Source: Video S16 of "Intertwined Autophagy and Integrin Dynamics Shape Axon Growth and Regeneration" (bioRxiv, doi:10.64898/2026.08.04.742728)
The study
The authors culture dorsal root ganglion explants from three-month-old mice for three days on laminin and film vesicles in living axons, intact, cut or drug-treated, to ask how autophagy and integrins (adhesion receptors) relate to axon growth and regeneration.

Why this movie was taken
It belongs to a set of four (Videos S13–S16) in which integrins are manipulated for 3 h before imaging: control, aggrecan (used to inactivate integrins), manganese (used to activate them), or both. By order this should be aggrecan plus manganese, but the file carries no label. The neurons express tandem RFP-EGFP-LC3B. Autophagosomes carry both colours and look yellow; autolysosomes, where acid quenches EGFP, look red only. A single panel shows an axon, with green and red merged, by spinning disk confocal. The methods give 1 frame per second for 2 min (120 frames here). Scale bar probably 10 µm, as in the matching figure; it is not labelled in the movie.

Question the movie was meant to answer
With both treatments together, how many autophagic vesicles of each type are in the axon, and do they move, and in which direction?

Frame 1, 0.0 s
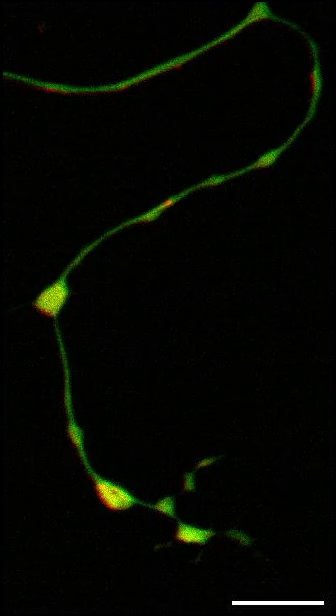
This is the far end of an adult sensory axon, probably entering from its out-of-view cell body at the upper left and ending in the fine, beaded branches at the lower end. LC3B is a cytosolic protein until it is lipidated onto forming autophagosomes. In other neurons, these form mainly near the axon tip, then dynein carries them toward the soma after they fuse with late endosomes (PMC5235353), and they acidify on the way. The tandem tag reports this: autophagosomes keep both EGFP and RFP, whereas acid quenches EGFP in autolysosomes. Integrins couple the axon to laminin; aggrecan should inactivate them and manganese reactivate them, so the pair, if that is the treatment here, asks whether restoring adhesion signalling also changes autophagy.

At this moment most LC3B looks diffuse, filling the shaft and pooling in several swellings, where the larger volume probably explains much of the brightness. A compact RFP-rich spot stands out mid-shaft beside a small varicosity. Another, more elongated, lies in the proximal bend, and two or three fainter ones lie along the most proximal stretch. Each has more RFP relative to EGFP than the cytosol around it, so all are candidate autolysosomes. The large distal swelling has patchy RFP enrichment that could be clustered vesicles, although RFP also fringes the same side of many structures, a channel offset. The terminal has thin, beaded processes rather than a broad, spread growth cone. Motion cannot yet be judged.

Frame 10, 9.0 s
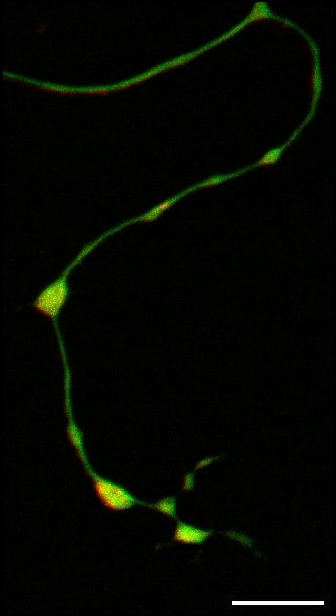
The axon is running several small RFP-rich vesicles toward the presumed soma, against the expected direction of growth. One leaves the proximal bend and covers most of the distance to the next swelling, nearly 8 µm in 9 s or about 0.9 µm/s if the bar is 10 µm. Ahead of it, on the most proximal stretch, another crosses about 10 µm between 2 and 7 s, roughly 2 µm/s, then hesitates, and a third slips out of view within the first 2–3 s. Such directed runs are too fast for diffusion and fit dynein on microtubules, whose plus ends point distally in axons. The spots carry more RFP per EGFP than the cytosol, so they are candidate autolysosomes, though vesicles this faint against bright cytosolic LC3B are hard to type.

A fainter RFP spot stays behind in the bend and shifts about 3 µm tipward after 6 s. The mid-shaft RFP-rich spot barely moves, drifting about half a micron distally into its varicosity; it is probably paused or tethered. Vesicles in one axon therefore differ in motility. The large swellings and terminal hold position, with no net growth or retraction.

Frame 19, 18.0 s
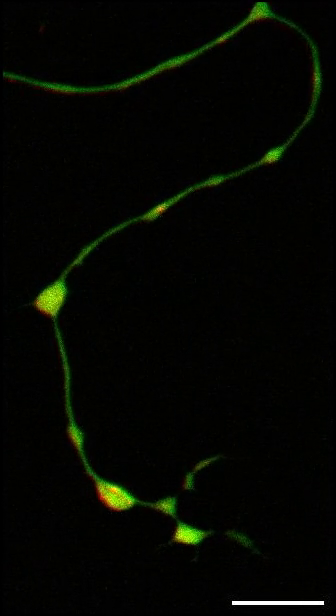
The axon carries its RFP-rich vesicles on toward the presumed soma in stop-and-go fashion. The one nearing the most proximal swelling enters it at about 10–11 s, is hidden there for 3–4 s, and by 15 s a similar spot sits on the shaft beyond it. If they are the same vesicle, it crossed about 7 µm in 6 s (over 1 µm/s, assuming a 10 µm bar), then barely moved through 18 s. The vesicle ahead of it resumes after 9 s, covers about 10 µm by 16 s, and pauses at the edge of view. Fast runs broken by pauses fit dynein-driven transport of candidate autolysosomes, and the swelling did not trap this one.

The fainter RFP spot left in the bend shuttles instead, moving 2–3 µm somaward and back at least twice, as if kinesin and dynein were alternating on one cargo. The mid-shaft RFP-rich spot creeps another half micron distally within its varicosity, so it is still not making a sustained run.

RFP patches in the distal swelling rearrange, and by 18 s one RFP-rich spot stands on the neck at its proximal end. The thin terminal branches change shape slightly without clear growth.

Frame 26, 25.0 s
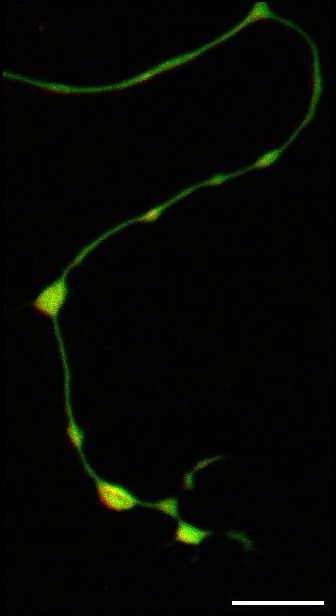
The axon carries RFP-rich material in both directions. Beyond the most proximal swelling, the vesicle followed earlier stays paused until about 20 s, then probably resumes toward the presumed soma, as a matching spot lies about 9 µm further on by 25 s. That is nearly 2 µm/s while moving (10 µm bar assumed), quick but compatible with dynein. Near the tip, a faint RFP-rich vesicle leaves the distal swelling, reaches the small varicosity proximal to it by about 23 s and lies beyond it by 25 s, some 8 µm in 7 s. That is the expected route for autophagic cargo made or matured distally.

The fainter RFP-rich spot in the bend now creeps distally, 5–6 µm by 24 s with a halt near 22–23 s. Kinesin could pull it toward the microtubule plus ends.

The mid-shaft spot also shifts about 1 µm tipward, mostly before 22 s, then settles within a more compact varicosity, so "tethered" now looks too strong. Its RFP excess is less obvious there, probably from overlapping cytosolic EGFP rather than lost acidity. The next proximal varicosity slides well under 1 µm the same way, so shifting cytoplasm may carry some cargo. Other RFP patches still rearrange within the distal swelling, and the tip does not advance.

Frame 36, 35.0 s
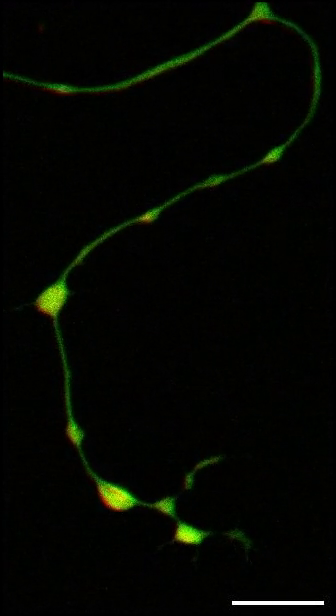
The axon sends both of its proximal vesicles toward the presumed soma. The leading one, a candidate autolysosome, advances about 9 µm (10 µm bar assumed), running, pausing near 27–29 s, then running again until about 32 s. It stops at a small proximal varicosity, where it shows as a distinct RFP-rich spot. This stop-and-go pattern fits dynein repeatedly engaging and disengaging.

The fainter spot that crept tipward around the bend probably reverses. Matching RFP signal climbs back from about 27 s and reaches the most proximal swelling by 35 s, about 1.6 µm/s on average. If it is one vesicle, it probably carries both kinesin and dynein, and its distal movement was a temporary excursion. The vesicle that left the distal swelling is too faint to follow securely beyond the small varicosity.

The mid-shaft spot creeps another 0.7 µm or so tipward, while the larger varicosity proximal to it slides about 0.6 µm back toward the soma. These opposing shifts argue against whole-axon drift and suggest local redistribution of cytoplasm. The tip still does not advance.

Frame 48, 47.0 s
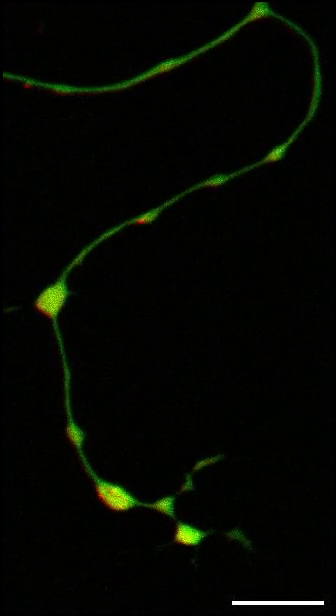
The axon keeps moving both proximal RFP-rich vesicles toward the presumed soma, each in bursts. The leading one, a candidate autolysosome, leaves the small proximal varicosity, slips back about 1 µm between 37 and 41 s, and by about 43–45 s stands clear, nearly 4 µm further on (10 µm bar assumed), before stalling. The second probably exits the most proximal swelling by 39 s, creeps at roughly 0.4 µm/s until 43 s, then speeds up to about 1.6 µm/s. By 47 s matching signal sits in a shaft thickening that has become more compact, so cargo may be crowding there, although this hides how much EGFP the vesicle keeps. Slow, fast and backward phases on one route fit dynein working against intermittent drag or opposing kinesin.

The mid-shaft spot creeps another half micron tipward and again looks distinctly RFP-rich. This supports the view that its weaker RFP excess at 25 s came from overlapping cytosolic EGFP, and that it is acidic. RFP patches in the distal swelling show no further departure, and the tip shows no net advance.

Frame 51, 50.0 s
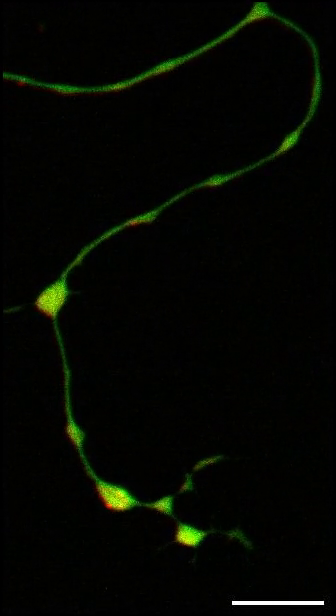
The axon moves its second vesicle quickly toward the presumed soma. Matching signal, only weakly RFP-rich against the cytosol, leaves the shaft thickening at about 48 s and ends about 5–6 µm further on (10 µm bar assumed), accelerating to over 2 µm/s after 48 s. The thickening therefore held it only briefly. This is near the fast end of dynein transport; overlapping cytosolic EGFP leaves it unclear whether this is an autophagosome or autolysosome. The leading candidate autolysosome only creeps about 0.7 µm somaward, so vesicles on the same route still behave differently.

The larger varicosity just distal to the bend slides about 2 µm somaward, mostly by 49 s, and lengthens. Faint RFP signal had approached it from the distal side at about 44–46 s, and similar signal emerges on its proximal side at 49–50 s. A third somaward vesicle probably passed through and may have dragged the varicosity with it, though the signal is too dim to be sure. The mid-shaft RFP-rich spot meanwhile advances nearly 1 µm tipward as its own varicosity stretches the same way. Varicosities thus look partly mobile, shifting in the direction of nearby cargo rather than serving as fixed stations. The tip does not advance.

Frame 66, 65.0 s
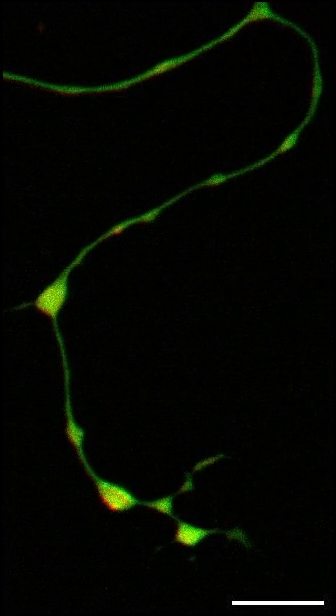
The axon moves RFP-rich cargo in opposite directions, with fast traffic toward the presumed soma on its proximal stretch. The second vesicle keeps running at about 2 µm/s (10 µm bar assumed), overtakes the nearly stalled leader at about 55–57 s and leaves the field by about 58 s. The leader creeps on and leaves just after 62 s. A vesicle can thus pass another in this narrow shaft, so the leader's stall reflects its own motors or attachments rather than a blocked track. From about 58 s another RFP-rich vesicle crosses the most proximal swelling and reaches the next shaft thickening by 65 s, about 14 µm at 2 µm/s. It may be the faint signal that entered the bend at 50–53 s.

The mid-shaft candidate autolysosome creeps tipward by about 2 µm, mostly after 58 s, reaching roughly 0.25 µm/s. By 65 s it occupies its own small bulge, while the varicosity that held it stays behind and contracts. This separation weakens my earlier idea that shifting cytoplasm simply carries it; the vesicle probably has its own motor pull, perhaps kinesin working against dynein or drag, which would explain the slow pace.

RFP patches remain in the distal swelling, and the tip does not advance.

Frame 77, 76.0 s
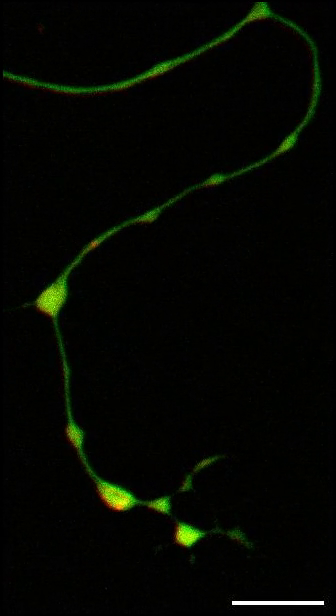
The axon carries cargo both ways at very different speeds. On the most proximal stretch, the latest RFP-rich vesicle runs on from the shaft thickening toward the presumed soma, covering about 15 µm in 11 s (10 µm bar assumed) and nearing the edge of view by 76 s. Meanwhile the mid-shaft candidate autolysosome continues toward the tip in distinct runs. It moves nearly 2 µm between 65 and 69 s, stalls until about 73 s, then resumes and gains about 1 µm by 76 s. Its moving speed is roughly 0.4 µm/s, so part of the slow average comes from pausing. Kinesin pulling against intermittent dynein or drag would fit.

The local bulge travels with the vesicle, while the varicosity it left stays put and the shaft between them thins. This strengthens the case for motor-driven movement, with cargo locally distending a narrow axon. It remains RFP-rich, so acidified cargo apparently need not head toward the soma.

RFP patches still rearrange in the distal swelling, and a faint filopodium on the terminal side branch reaches about 3 µm without net advance of the tip.

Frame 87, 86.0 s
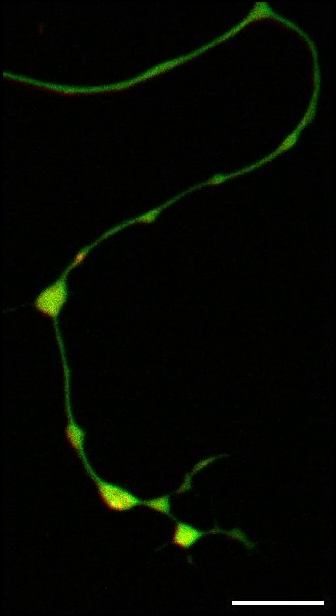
The axon keeps hauling its mid-shaft candidate autolysosome tipward, so this is now sustained net anterograde transport rather than a brief excursion. The RFP-rich spot gains about 2 µm in 10 s (10 µm bar assumed). It slows around 79–81 s, picks up to roughly 0.3 µm/s until 83–84 s, then slows again, ending a few micrometres short of the large mid-axon swelling. This is slower than its earlier runs and well below typical fast kinesin transport, probably because of opposing dynein or drag in the narrow shaft. The shaft bulges around the vesicle at each position, which supports local distension by the cargo.

The last proximal vesicle is gone from view by about 78 s. The compact varicosity on the most proximal stretch flattens and spreads, and faint thickening appears in the bend proximal to the next varicosity. Neither contains a distinct RFP spot, so I read these as redistributed cytoplasm or unlabelled cargo. RFP patches stay inside the distal swelling. The thin filopodium on the terminal side branch lengthens to about 3.5 µm, so the terminal is still exploring although its main branches do not advance.

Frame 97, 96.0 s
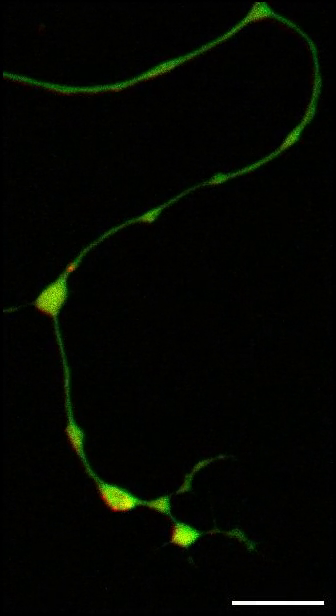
The axon brings its mid-shaft candidate autolysosome to the neck of the large mid-axon swelling, still tipward but slower. The RFP-rich spot covers about 1.5 µm in 10 s (10 µm bar assumed), roughly half a micron by 88 s, another half by 93 s and the rest by 96 s. This slow movement in small steps, averaging about 0.15 µm/s, fits kinesin working against dynein or drag. The spot has not entered the swelling, so whether it will be captured or pass through remains open. It now looks compact and strongly RFP-rich, supporting an acidic identity, while the local bulge is smaller, so the distension may include surrounding cytoplasm as well as the vesicle.

A fine side process from this swelling brightens near the edge of view by 94–96 s, probably as cytosolic LC3B shifts within it. No discrete vesicle is visible there. The filopodium on the terminal side branch reaches about 4 µm. RFP patches remain in the distal swelling, no proximal vesicle is securely trackable, and the main tip does not advance.

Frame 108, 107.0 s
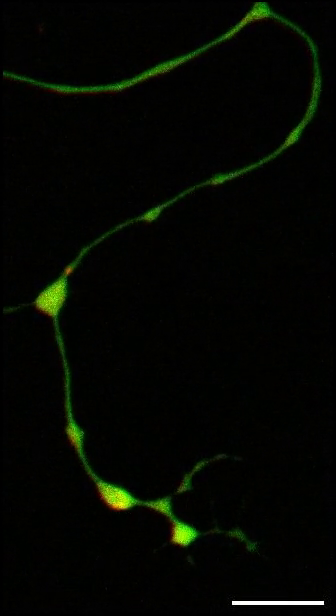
The axon's mid-shaft candidate autolysosome has almost stalled at the neck of the large mid-axon swelling. The RFP-rich spot advances less than half a micron tipward in 11 s (10 µm bar assumed), with little clear movement until the last few seconds. That averages about 0.03 µm/s, far below its earlier runs of about 0.4 µm/s, and it still has not entered the swelling. Kinesin may be balanced by dynein, or the vesicle may be meeting crowded or rearranged microtubules where the shaft widens; the movie cannot separate these. It stays compact and RFP-rich as it slows, so there is no sign of a change in acidity.

Elsewhere, the axon mostly redistributes cytosolic LC3B. The varicosity the spot left long ago becomes slightly more compact, and the shaft just proximal to the most proximal swelling broadens, without a distinct vesicle in either. At the tip, LC3B fills the thin neck between the branch point and the terminal varicosity while that varicosity edges back toward the branch point, so cytoplasm is probably being pulled or pushed proximally. A second filopodium, over 3 µm long, now stands on the terminal side branch. RFP patches remain in the distal swelling.

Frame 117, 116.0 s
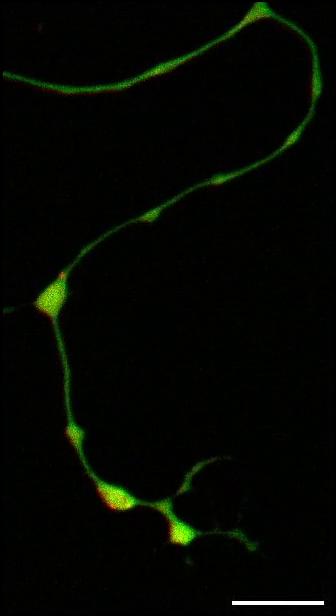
The axon moves its mid-shaft candidate autolysosome a last short step tipward, then holds it at the proximal edge of the large mid-axon swelling. The RFP-rich spot gains about 0.8 µm (10 µm bar assumed), nearly all by 110–112 s at roughly 0.2 µm/s, then shows no clear movement to 116 s. The near-stall in my last note was therefore not final. Kinesin probably re-engaged briefly before opposing dynein, or a change in microtubule order where the shaft widens, stopped it again. The spot remains RFP-rich at the rim, with no clear entry into the swelling. Summed over the movie, it has travelled roughly 14 µm tipward.

In the bend, a diffuse thickening slides about 2 µm somaward and becomes a compact bulge by 116 s, without a distinct RFP spot beyond the edge fringe, so it is probably redistributed cytoplasm or unlabelled cargo. The mid-axon swelling's side process dims, and distal RFP patches stay put. The terminal varicosity draws further back toward the branch point as the neck between them keeps thickening, so the tip retracts slightly rather than advancing.

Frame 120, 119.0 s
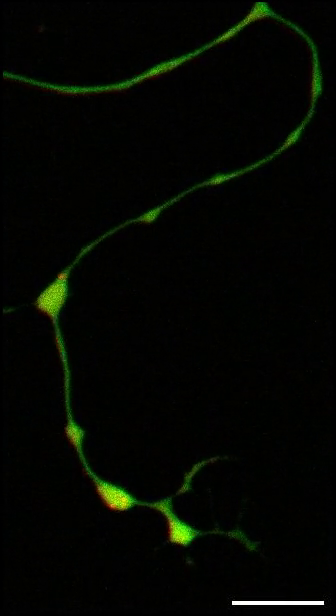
The axon ends the movie with its mid-shaft candidate autolysosome still parked at the proximal edge of the large mid-axon swelling. The RFP-rich spot moves no more than flicker in these 3 s, so the stop since about 112 s now lasts some 7 s, and its entry into the swelling remains unseen.

Material leaves three swellings meanwhile. A packet bright in both EGFP and RFP moves out of the most proximal swelling toward the presumed soma at roughly 0.8 µm/s (10 µm bar assumed); it could be an autophagosome, but it is elongated and may be a bolus of cytosol. An RFP-rich streak shifts about 2 µm tipward on the shaft just distal to the mid-axon swelling. Fainter RFP signal just proximal to the distal swelling lies slightly further somaward at 119 s than at 118 s. All three are too brief to type. The tip does not advance.

Over two minutes, this axon sent about five or six RFP-rich vesicles somaward in fast bursts, and one crept tipward. No autophagosome was identified securely, though bright cytosolic LC3B could hide some. One unlabelled axon cannot show whether aggrecan plus manganese caused this pattern.

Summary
LC3B marks autophagosome membranes once lipidated. Microtubule motors carry these vesicles, and acidification after lysosome fusion quenches EGFP but spares RFP. In this adult sensory axon, most LC3B looks cytosolic, filling the shaft and swellings. Distances assume a 10 µm bar, and the soma is presumed to lie beyond the proximal end of the shaft.

Small RFP-rich vesicles repeatedly ran somaward in bursts of roughly 1–2 µm/s separated by pauses, which fits dynein. One was gone within 3 s, and a second reached the edge of view by 16–19 s. A third left the bend at 0 s, slipped back briefly near 37–41 s and left the field after 62 s. A fourth shuttled in the bend, crept tipward, reversed near 25–27 s, overtook the third and left by about 58 s. Another crossed the proximal stretch at 58–77 s, and a faint one left the distal swelling at 17–27 s. The mid-shaft vesicle went the other way. It crept until about 58 s, moved in runs of about 0.4 µm/s at 65–76 s, slowed, and parked at the edge of the mid-axon swelling by 112 s, about 14 µm from its start. The tip did not advance. The terminal varicosity drew back about 1 µm after 65 s and its neck thickened after 96 s, while two thin filopodia extended from the side branch.

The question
Partly answered. I count six or seven mobile RFP-rich vesicles, all candidate autolysosomes: five or six somaward (the faint distal one may be the same as the 58–77 s one) and one tipward (0, 25, 65, 96 and 119 s). The tipward one is the most secure; the others rest on linking faint spots between frames. Their RFP relative to EGFP is above that of the surrounding cytosol, but some EGFP usually remains. EGFP still fluoresces weakly near pH 6 (PMC4207750), so some may be only partly acidified. No autophagosome is secure: a packet bright in both tags left the most proximal swelling at 115–119 s but could be cytosol, and bright cytosolic EGFP could hide others. Clustered vesicles in the swellings cannot be counted, and two RFP streaks between the large swellings at 116–119 s remain untyped. One unlabelled axon per condition cannot show any effect of aggrecan plus manganese.

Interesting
1. A candidate autolysosome makes sustained tipward progress. Acidified cargo may not always head somaward; local delivery or unbalanced motors are possible. At least two companion axons, presumably the control and manganese, also contain an RFP-rich vesicle moving tipward, so this is not peculiar to the present treatment. Confidence is high for the movement, moderate for identity. Test: co-image LAMP1 and a pH or cathepsin probe, then inhibit kinesin-1 or dynein.

2. This vesicle slows and parks where the shaft widens, whereas somaward vesicles crossed swellings with delays of a few seconds at most, and one overtook a stalled vesicle. Swellings might stop cargo selectively, through microtubule disorder or local adhesion. Confidence is low, from one vesicle. Test: track many vesicles with labelled EB3, microtubules and active β1 integrin.

3. Varicosities move independently. The one distal to the bend jumped about 2 µm somaward at 46–49 s, as faint RFP signal appeared to pass through it, and the terminal one drew back about 1 µm. Passing cargo might drag cytoplasm, or actomyosin, membrane tension or weak adhesion might move it. Confidence is high for the shifts, low for the cause. Test: cytosolic and membrane markers with blebbistatin, on varied laminin, across all four treatments.

